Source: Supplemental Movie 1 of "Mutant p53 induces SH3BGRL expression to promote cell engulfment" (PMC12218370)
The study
The authors use A431 human epidermoid carcinoma cells, which naturally carry mutant p53 (R273H), and CRISPR p53 knockout A431 cells to study how cell-in-cell structures form, in which one cell lies inside another, and what mutant p53 does in this.

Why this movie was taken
It belongs to experiments in which A431 cells, with or without mutant p53, are cultured with inert beads instead of neighbouring cells. This movie shows A431 Ctrl (mutant p53) cells, the control line. Green: carboxylate-modified polystyrene fluorescent beads, stated to be 5 µm wide. Grey: transmitted light (brightfield). The related experiment used mCherry-labelled cells, but no red is evident in the two frames seen. Single panel, live spinning disk confocal microscope. The printed clock runs from 0 to 23 h over 93 frames, so about 15 min per frame. The scale bar is labelled 5 µm, but the beads look less than half its length, so the bar or the stated bead size may be wrong.

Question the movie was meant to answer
How do the cell and the beads near it behave towards each other over time?

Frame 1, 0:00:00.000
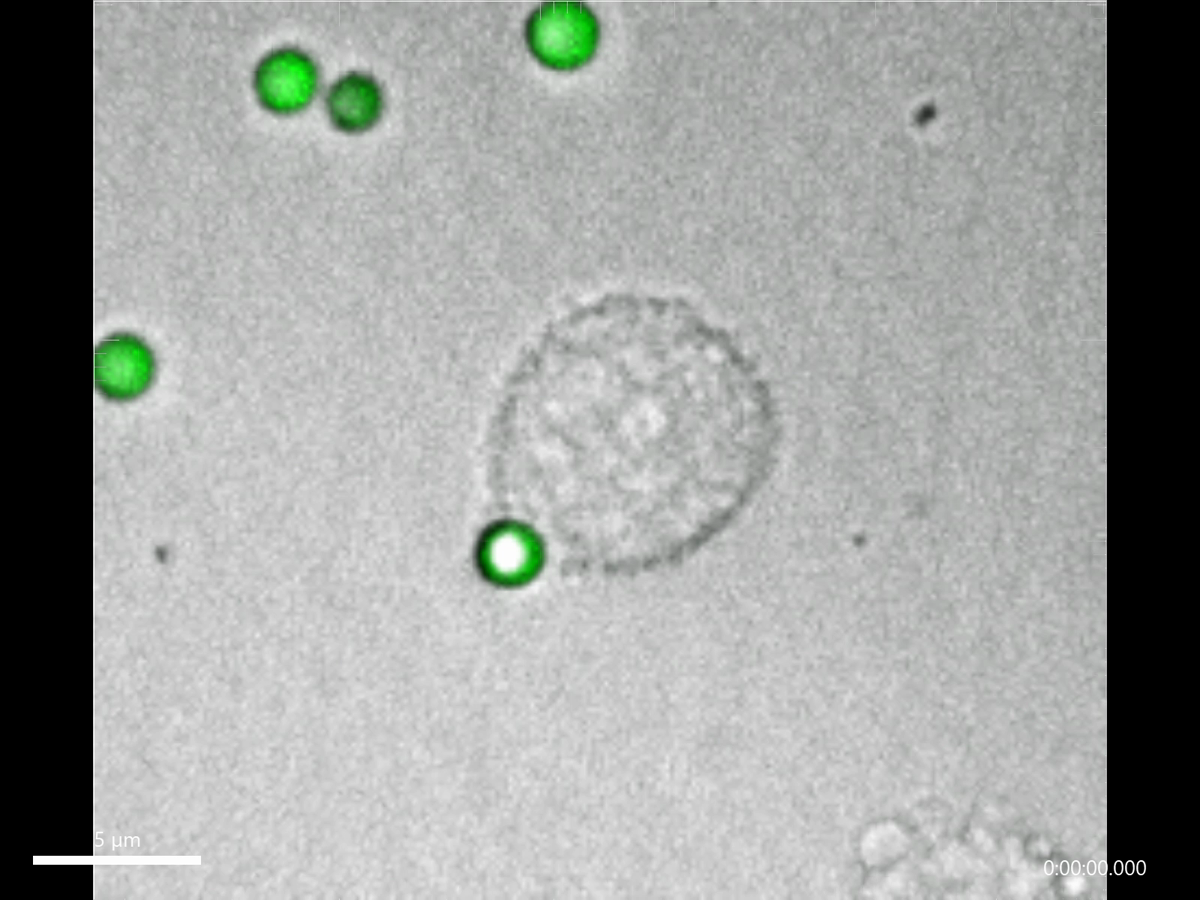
An A431 carcinoma cell sits among polystyrene beads that stand in for neighbouring cells. In entosis, a well-studied route to cell-in-cell structures, E-cadherin joins two cells and the inner cell's actomyosin contraction helps push it into its host. A bead has no cadherins and cannot contract, so any active capture or uptake must come from the cell, through membrane protrusions, adhesion and actin remodelling. Carboxylated beads probably adsorb serum proteins that surface receptors could grip. Other work links mutant p53 to engulfing behaviour. This control line carries R273H, so the film probes what such a cell does to an inert target, although one line alone cannot assign the behaviour to p53.

At the start the cell is rounded and barely spread, with a finely rough margin, granular cytoplasm and no obvious broad lamellipodium, as expected if it was recently plated. It spans about four bead widths, roughly 20 µm if the beads are 5 µm, a plausible size for A431 that makes the scale bar suspect. One bead already touches its edge, but most of it projects beyond the outline, so I see contact rather than engulfment; its bright centre is probably lensing by the bead. The other beads lie well away. A second, lumpy cell at the edge of view may be blebbing or vacuolated.

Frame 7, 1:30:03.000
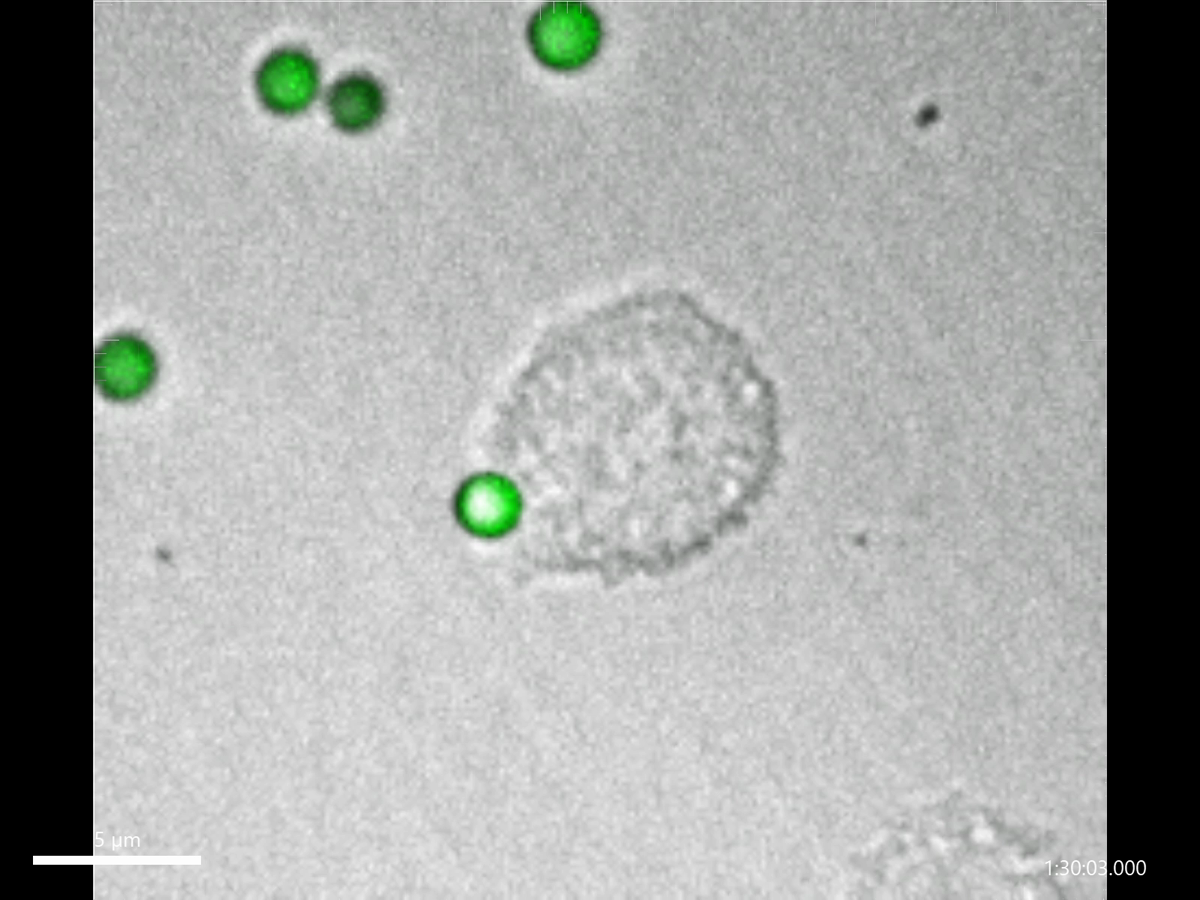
The cell holds the bead at its surface and shifts it along its edge without taking it in. Over 90 minutes the bead travels just under one bead diameter around the margin, fastest in the first 15 minutes, while the distant beads stay put. Flow or stage drift would therefore not explain it. The likely cause is local pulling or pushing: the bead is probably stuck to the membrane and carried by cortical actin flow or short protrusions, although rolling on a weakly adhesive surface is possible. Its dimmer centre suggests that it also changed height.

The cell's fine, spiky margin keeps changing, consistent with active microvilli, filopodia or small ruffles, yet the cell neither spreads nor migrates appreciably. Most of the bead still lies outside the outline, and no cup of membrane is resolved around it, so this is capture and transport rather than engulfment. The neighbouring cell loses its large rounded bulge within 15 minutes, which favours a retracting bleb over a vacuole.

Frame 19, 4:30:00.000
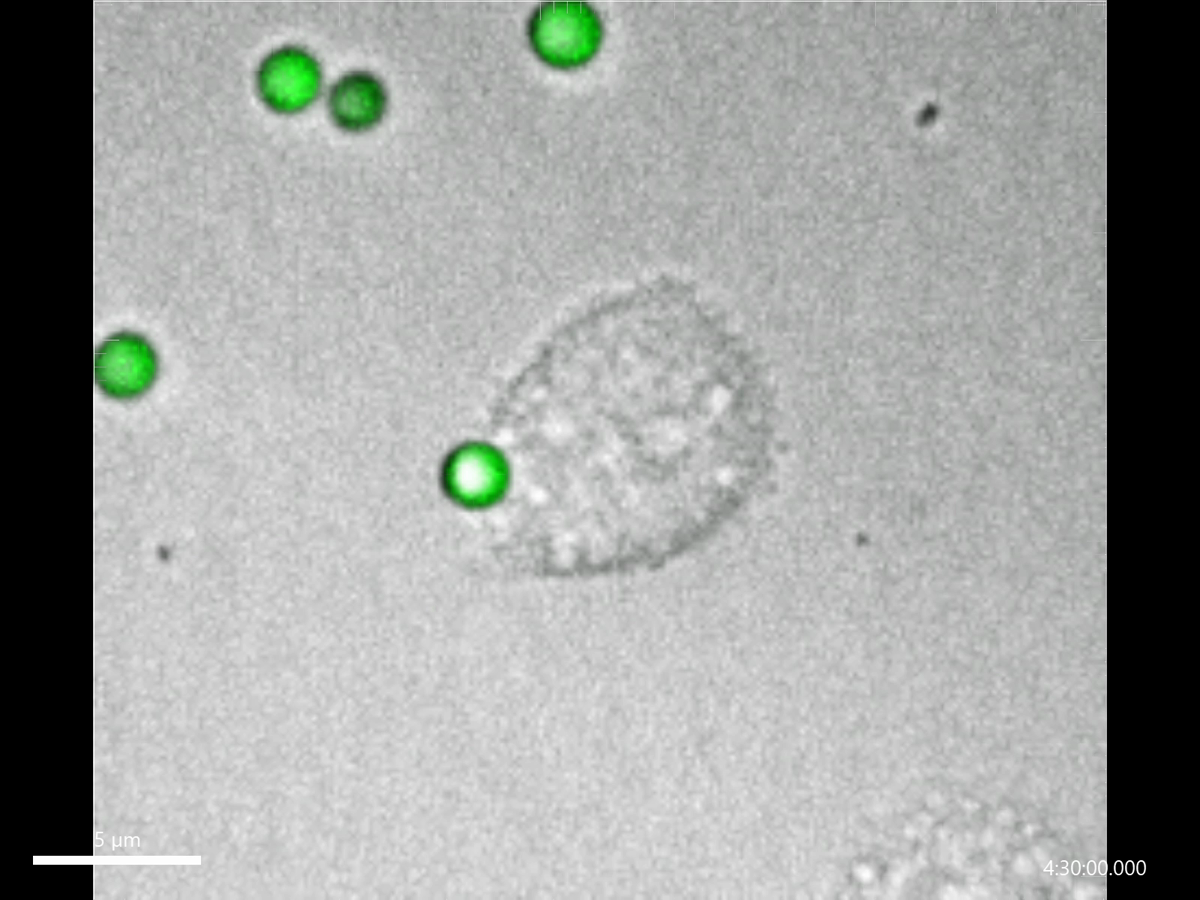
The cell keeps its grip on the bead but still does not engulf it: three hours on, the bead sits against the margin, mostly outside the outline. It stays almost still for about two hours, then slides roughly half a bead diameter along the edge, mainly in the last half hour, while the distant beads stay put. This stop-and-go motion fits a bead tethered to the membrane and moved by intermittent cortical actin flow or local protrusion better than steady drift.

The cell remains anchored and hardly spreads, although its body tapers toward the bead side and a thin, faint edge now reaches out beside the bead. That edge could be an early lamella or the start of wrapping, but no cup is resolved. The bright spots in the cytoplasm look larger at the end and may be vesicles or vacuoles, though a slight focus change could exaggerate them. Contact alone has therefore not triggered rapid phagocytosis-like uptake.

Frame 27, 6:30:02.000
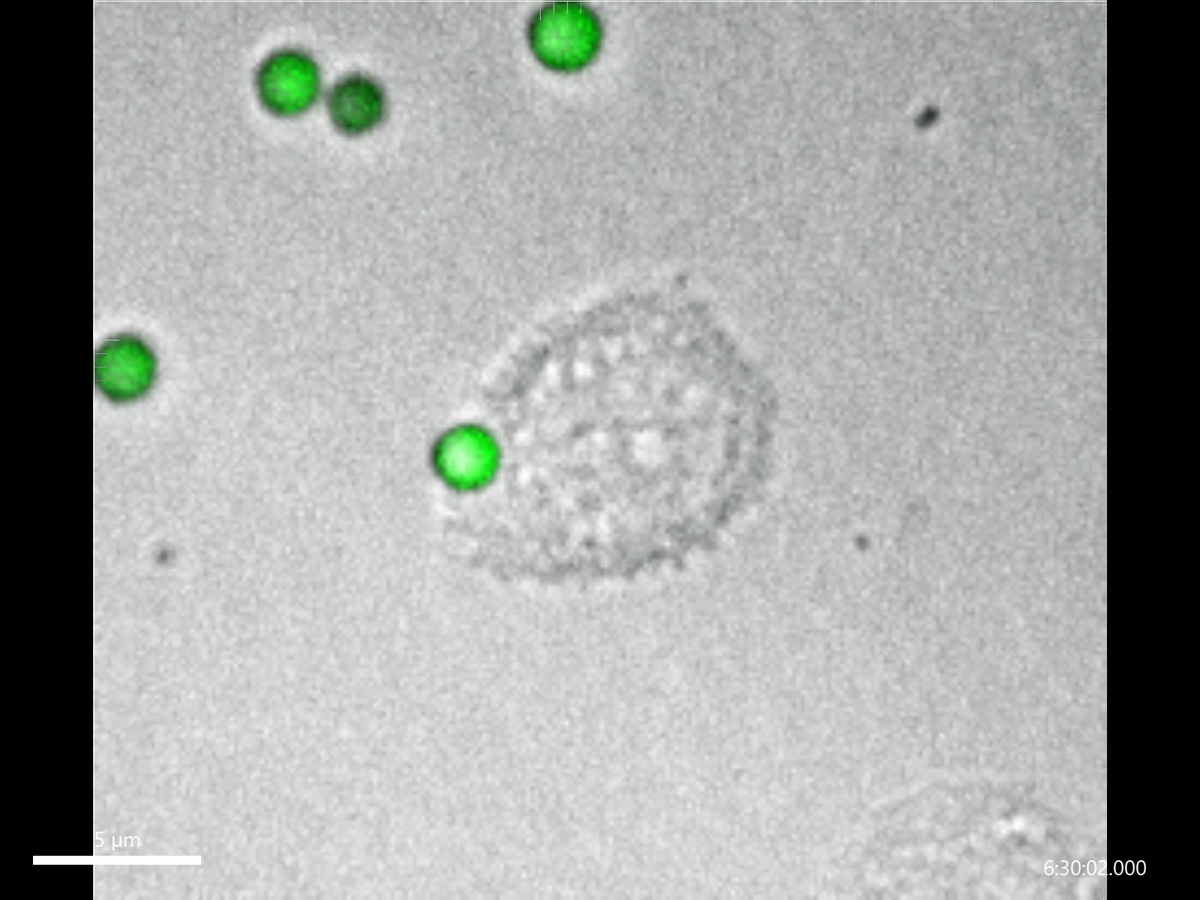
The cell is extending its edge alongside the bead rather than pulling the bead inward. The thin, faint margin seen earlier becomes a broader, ruffled lobe reaching about as far out as the bead's outer side, so the bead now sits in a shallow notch between two stretches of cell edge. Local actin polymerisation probably drives the lobe. It could be partial wrapping, or ordinary spreading that happens to flank the bead; no closed cup is resolved.

The bead moves back and forth along the margin by about a third of its diameter, ending slightly farther along and outward, while distant beads barely shift. Reversals favour a tether under competing protrusive and retractive forces over one-way cortical transport. The cell body stays anchored.

The bead's bright centre fades and recovers between 5:45 and 6:15 together with the centres of the distant beads, so that flicker is probably focus. At 6:30 it dims more than theirs do, so the bead may have sunk or tilted as the lobe reached out beside it. Two small bright vesicles now stand out under the margin near the bead. The double contour on the far side could be a focus effect.

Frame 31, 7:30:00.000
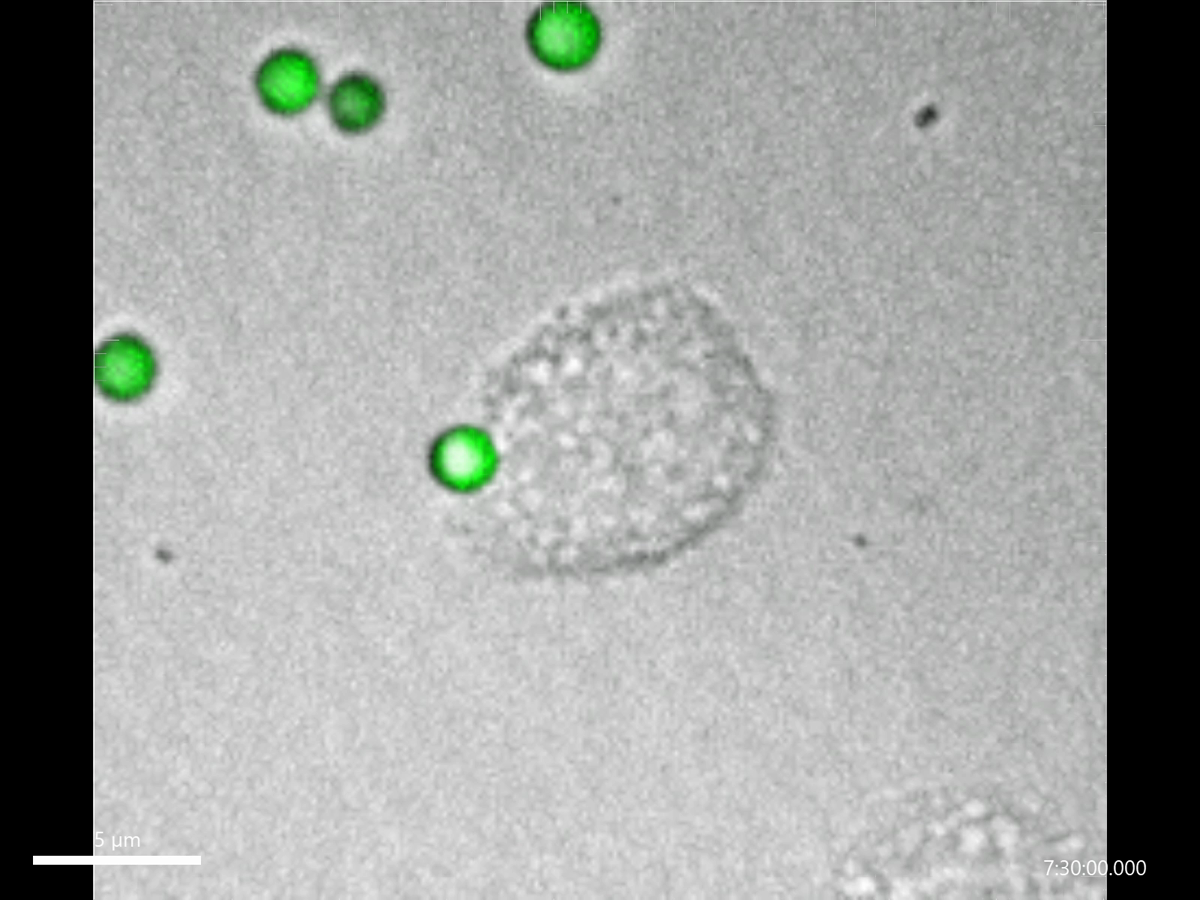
The cell keeps the bead tethered at its edge for another hour without drawing it in. The bead wobbles by only a small fraction of its diameter and ends almost where it began, still mostly outside the outline. The tether is therefore holding while pushing and pulling forces produce little net transport. The bead's centre stays dim and then brightens by 7:30, more than the distant beads change, so the bead may be rocking or shifting in height on its tether.

The flanking lobe has not closed around the bead: its outer edge is fainter and no farther forward, perhaps slightly withdrawn. This could be ordinary lamellar ruffling beside an attached bead, or slow wrapping. Epithelial cells are not professional phagocytes: MDCK and Caco-2 cells took about 23–32 minutes to internalise 2 µm beads coated with a strong ligand (PMC2699028), so a larger bead without a dedicated ligand could stall for longer.

The cell's margin alternates between rough and smooth, and the far-side double contour disappears. Ruffling and retraction could do this, but focus shifts may contribute. A pair of bright vesicles under the margin, about one and a half bead widths from the bead, persists through the whole hour. They are probably small vacuoles or macropinosomes, and they are present while the bead is still outside.

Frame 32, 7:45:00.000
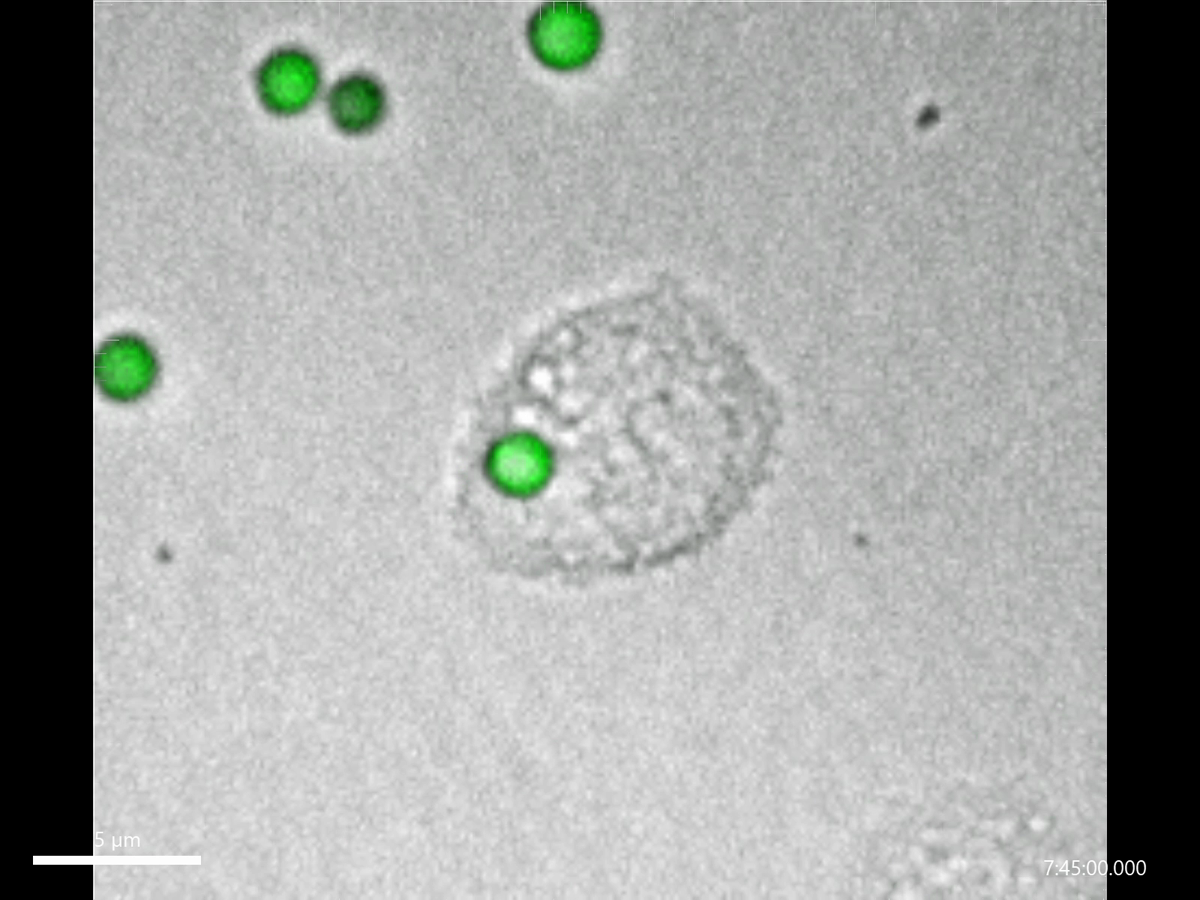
The cell abruptly moves the bead from its edge to within its outline, the first event that looks like uptake. Within one 15-minute interval, after hours of stalling, the bead travels about 0.8 of its diameter inward while distant beads stay put. Cell margin now runs continuously outside it, roughly where the bead's outer side had been, so the edge advanced as the bead moved in. Actin-driven protrusion around the bead followed by inward pulling, probably with actomyosin, would fit a phagocytosis-like step. With an inert bead, the force must come from the cell.

Internalisation is not proven: the bead could have been carried onto the upper surface by cortical flow, or the cell could have spread over it.

The pair of vesicles that already lay under the margin stays in place, so the bead has come closer to them rather than bringing them in. Smaller bright spots directly beside the bead become distinct only now and may be macropinosomes formed with the ruffling, though the cell's overall texture also changed, suggesting a focus shift.

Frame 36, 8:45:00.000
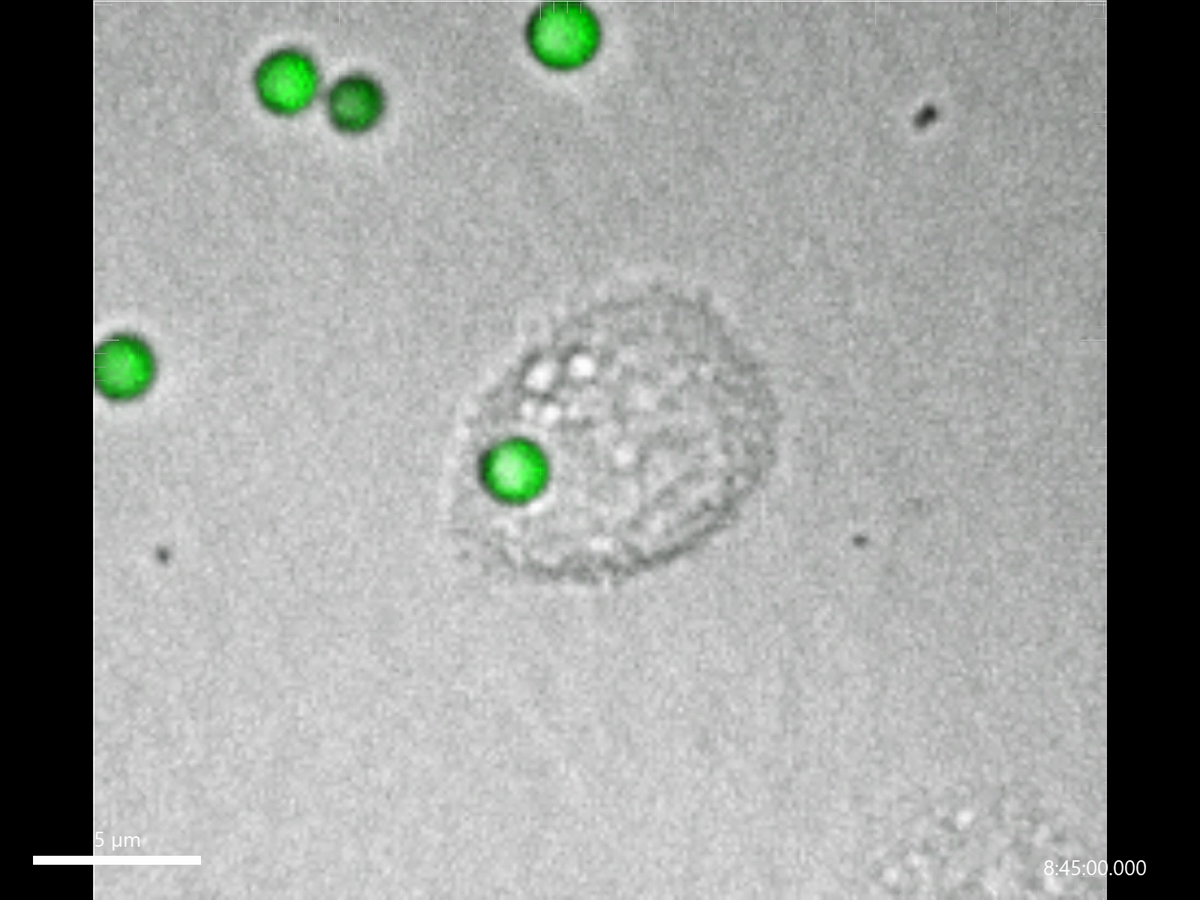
The cell keeps the bead within its outline for the full hour, so the sudden inward step was lasting rather than a brief excursion. The bead shifts by only about a tenth of its diameter, ending slightly back toward the margin, and a thin, faint strip of cell still extends beyond it. Continued cortical flow over the upper surface should usually carry a bead farther inward, as should the microtubule-driven transport that carries large phagosomes toward the nucleus in macrophages (PMC5719076). Neither is seen. The bead is probably held in the peripheral cytoplasm or cortex, perhaps by actin.

The bead's centre stays mostly dimmer than when it sat outside, a larger drop than the distant beads show. A bead that lies lower, or is bathed in cytoplasm rather than medium, would look like this, which makes a ride on top of the cell less likely; a bead anchored beneath or beside the cell remains possible.

A cluster of bright, rounded vesicles persists beside the bead, with about four distinct by the end. Their persistence through changes in cell texture favours real vacuoles over a focus effect; macropinosomes or endolysosomes are plausible, but fusion with a bead compartment is not visible. The margin keeps ruffling while the cell stays in place.

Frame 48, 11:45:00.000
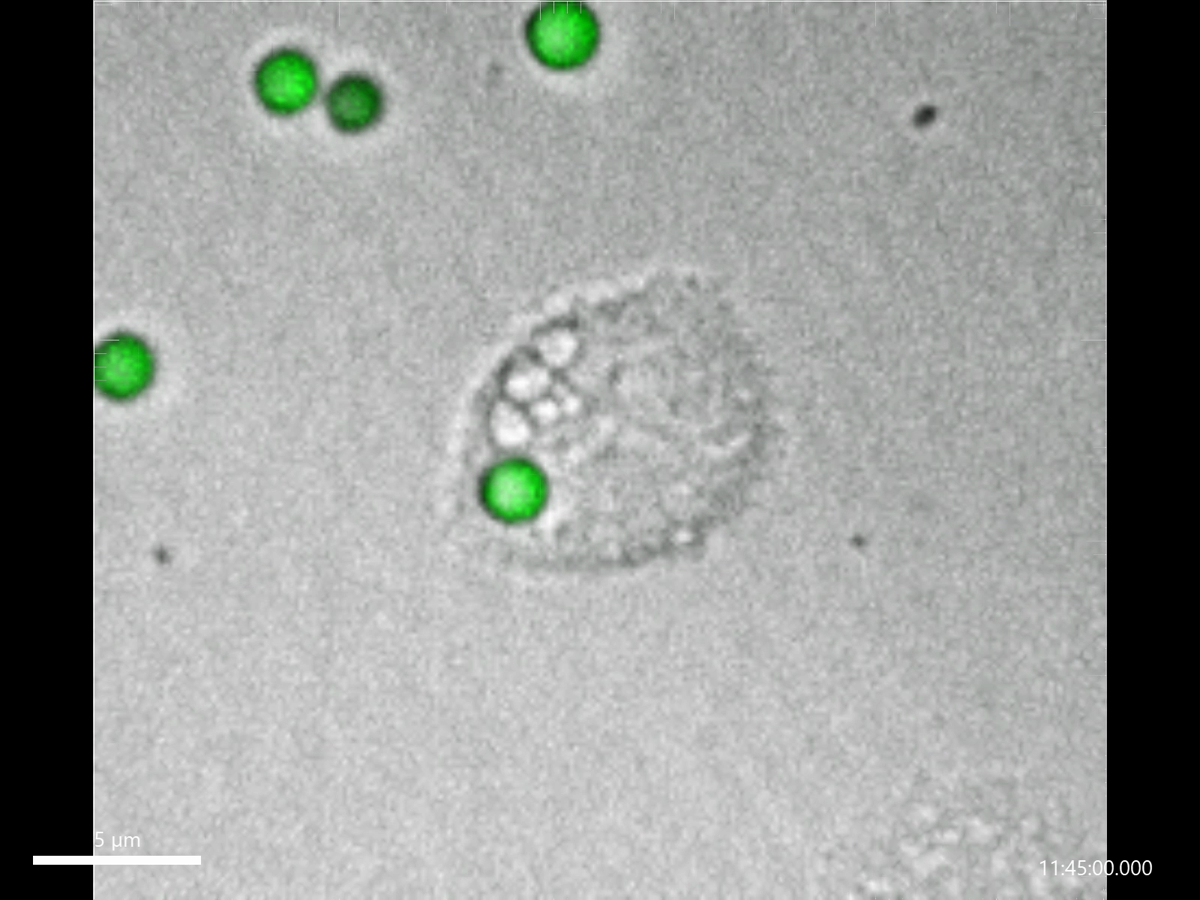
The cell's vacuoles enlarge steadily while it keeps the bead within its outline. The cluster beside the bead grows from about four vesicles to five, three of them large and lined up under the margin, the biggest now over half a bead wide. This slow, progressive growth over three hours, with the cell otherwise in place, makes a focus artefact unlikely. Fusion of macropinosomes or endolysosomes, or osmotic swelling, could produce it. No merger is resolved, and without a membrane or lysosome marker I cannot say whether bead uptake caused the swelling or the cell is simply stressed.

The bead barely moves for the first two hours, then slides about a third of its diameter along the margin, away from the cluster, as the vacuole next to it expands. That vacuole may be pushing it, which would fit a bead inside the cytoplasm, though cortical flow could also move it. The bead still has not travelled toward the cell centre, and internalisation remains unproven.

